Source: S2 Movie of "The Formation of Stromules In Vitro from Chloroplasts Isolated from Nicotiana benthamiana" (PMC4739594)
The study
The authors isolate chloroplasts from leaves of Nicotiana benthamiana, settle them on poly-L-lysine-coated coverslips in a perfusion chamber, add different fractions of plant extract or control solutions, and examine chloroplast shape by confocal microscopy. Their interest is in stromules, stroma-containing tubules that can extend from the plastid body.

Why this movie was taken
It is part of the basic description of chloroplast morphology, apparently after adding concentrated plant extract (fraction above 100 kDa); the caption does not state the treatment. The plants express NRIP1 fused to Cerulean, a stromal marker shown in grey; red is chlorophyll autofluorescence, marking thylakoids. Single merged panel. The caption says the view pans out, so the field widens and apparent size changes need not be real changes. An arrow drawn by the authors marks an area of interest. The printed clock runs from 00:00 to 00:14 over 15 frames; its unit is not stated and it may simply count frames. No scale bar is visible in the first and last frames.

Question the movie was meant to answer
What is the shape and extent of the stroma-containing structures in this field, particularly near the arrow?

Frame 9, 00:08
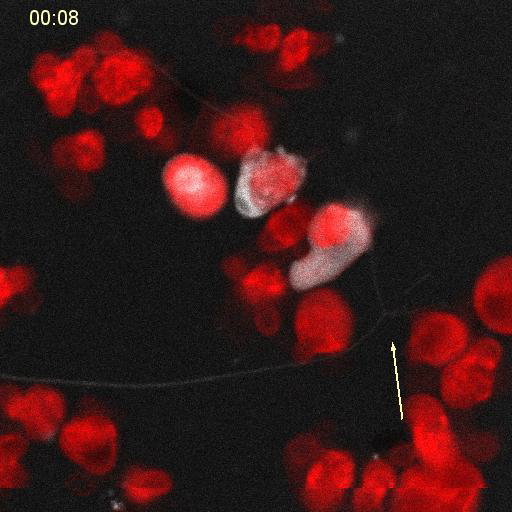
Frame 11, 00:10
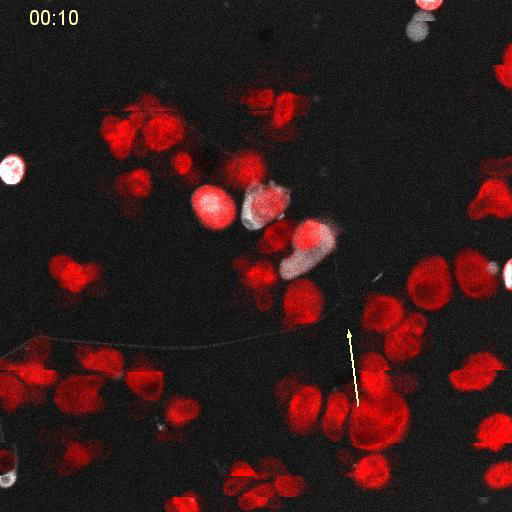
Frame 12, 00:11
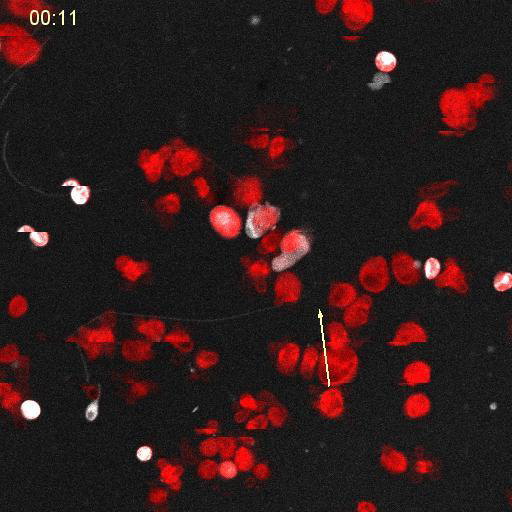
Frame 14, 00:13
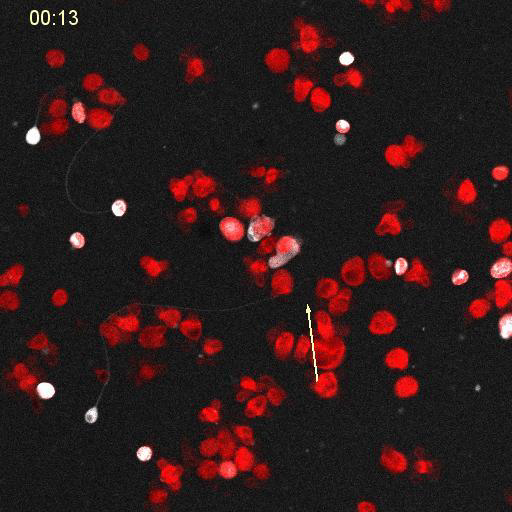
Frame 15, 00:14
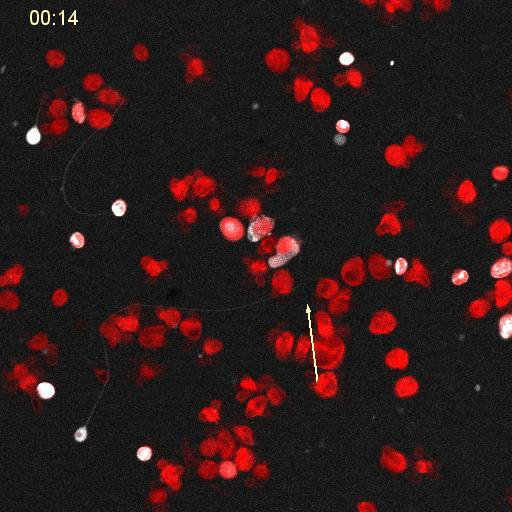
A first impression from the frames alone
A free NRIP1 teardrop draws out its thread while the bow beyond the snag hardly responds. Seen: the teardrop moves about one chloroplast diameter in each of the last two steps, its neck stays aligned with the trailing thread, settled plastids stay in place, and the bow toward the junction hardly changes. The stretch between teardrop and small plastid lengthens and dims. Inference: this is a natural tether-pulling experiment, with a loose stroma-filled end extending a membrane tube and a contact point isolating the load. It would mean a long stroma-filled tubule can lengthen outside the cell by passive drag, without motor-driven growth. Slack sliding past the plastids and a focus change remain possible.

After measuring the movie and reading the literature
Drifting stroma blob appears to stretch chloroplast tubule
In one event outside the cell, a loose stroma-filled blob on a chloroplast tubule moved away from settled plastids and the thread behind it lengthened; one floating particle moved the same way, so fluid drift is a likely but untested cause.

The test that would prove the cause, controlled flow with tracer beads and a focal stack, cannot be run on this file. What follows is one event with two clean steps, and it is not repeated in the five other movies.

The movie was recorded to show a branched stromule. At its far end the tubule passes a cluster of settled plastids, touches a small plastid and ends in a bright teardrop with almost no chlorophyll signal. In the last three frames zoom and position are fixed. The teardrop moves 17.8 and then 22.0 pixels, more than its own length, while settled plastids stay put. Its distance from the contact grows from 22 to 40 to 62 pixels in a nearly constant direction, and the stretch dims from 68 to 52 to 37 units, above off-thread nulls. So the first reader's observation is confirmed, except that frame 12 was distorted by a zoom during scanning.

What moves it? A dark floater crosses the field in the last step at 117 degrees; the teardrop goes at 119 degrees. A second, arched tubule also bows leftward. Drift is the simplest common cause. Against this, the floater is about three times faster and about 25 degrees off in the preceding step, two other thread-ending bodies in the field hardly move, and a similar teardrop in S1 is nearly still.

Is the tube lengthening? The bow holds only 1-3 pixels of slack against 39 gained, so taking up slack is not enough. Thread could still be fed past the plastid along the same curve; nothing marks the bow well enough to tell. The upstream limb dims by about a fifth at the end, so not all dimming is local, and the first sample lies beside the bright neck. The teardrop's own signal does not fall. Where new membrane comes from is unknown.

In frames 1-4, at almost constant zoom, the same tubule thins from 19 to 6 pixels at the left edge and a bead appears to move toward the free end. This suits stretching, but there the junction side thinned too and the junction shifted. Load isolation by the snag, the first reader's second inference, therefore holds at most late in the movie.

The paper cites S2 only for branching, and Figs 1-2 do not show the event. Passive pulling of stromules by moving anchors is described in living cells (PMC5498514). What is left is one in vitro case of a known kind, with a practical caution that drift in the chamber may stretch stromules.

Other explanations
(1) Thread fed or sliding past the snag, about 20% as main cause and about 35% as a contributor: for, a bead moved along the tubule early and thread could feed along an unchanged curve; against, the bow holds only 1-3 px of slack for 39 px gained. No fiducial on the bow in frames 13-15, so not excluded.
(2) Focus or tilt, about 5% as main cause: cannot move the body 40 px, but could alter apparent length and brightness; no stack exists.
(3) Active extension pushing the tip, about 5%: a large body with straight trailing thread moving with a floater argues against; cytosolic extract means motors are not formally excluded.
(4) Zoom or stage artefact, about 1% for frames 13-15; real in frame 12.
(5) Bleaching or general fading as sole cause of dimming, under 5%; as a partial contribution likely, since the upstream limb falls about 19%.
(6) Teardrop detached, under 5%: a continuous thread reaches its neck in every frame viewed.

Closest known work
Nearest opened: PMC5498514 (passages): in living cells a stromule tip anchored at the nucleus is drawn out as nucleus and plastid separate. Same: passive pulling between two points. Different: in vivo and cell-generated force.
PMC10726010 (passages): stromule pulled out via ER contact and retracting when contact breaks; cites Erickson and Schattat 2018 on pulling force and Andersson 2007 on optical tweezers (neither opened).
PMC5815851 (passages): tips pulled along microtubules.
PMC12608775 (passages): review; nothing on flow-drawn stromules in those passages.
PMC4739594 (opened): same data, in vitro stromules, no drag-driven elongation.
PMC4928115 (abstract only): neutrophil tethers under shear flow.
Left as new: one in vitro event in which a free stromule end, probably fluid-carried, lengthens its thread beyond a contact. Five stromule papers read in part and ten or fewer searches cannot show absence from the literature.

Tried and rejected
First bow trace used a wrong row window; repeated. Treating frame 12 as one zoom failed. Path-integrated thread intensity (3221, 3867, 3488, roughly constant while length grows) is disturbed by chlorophyll colour compression near the small plastid and is not used as proof of conserved content; replaced by straight segments with nulls. Whole-movie aligned intensity table missed the frame-1 tubule and mixed zooms. Reservoir test on the body is uninformative because of partial saturation and shows no loss. Floater detection missed frame 13; that position is by eye.

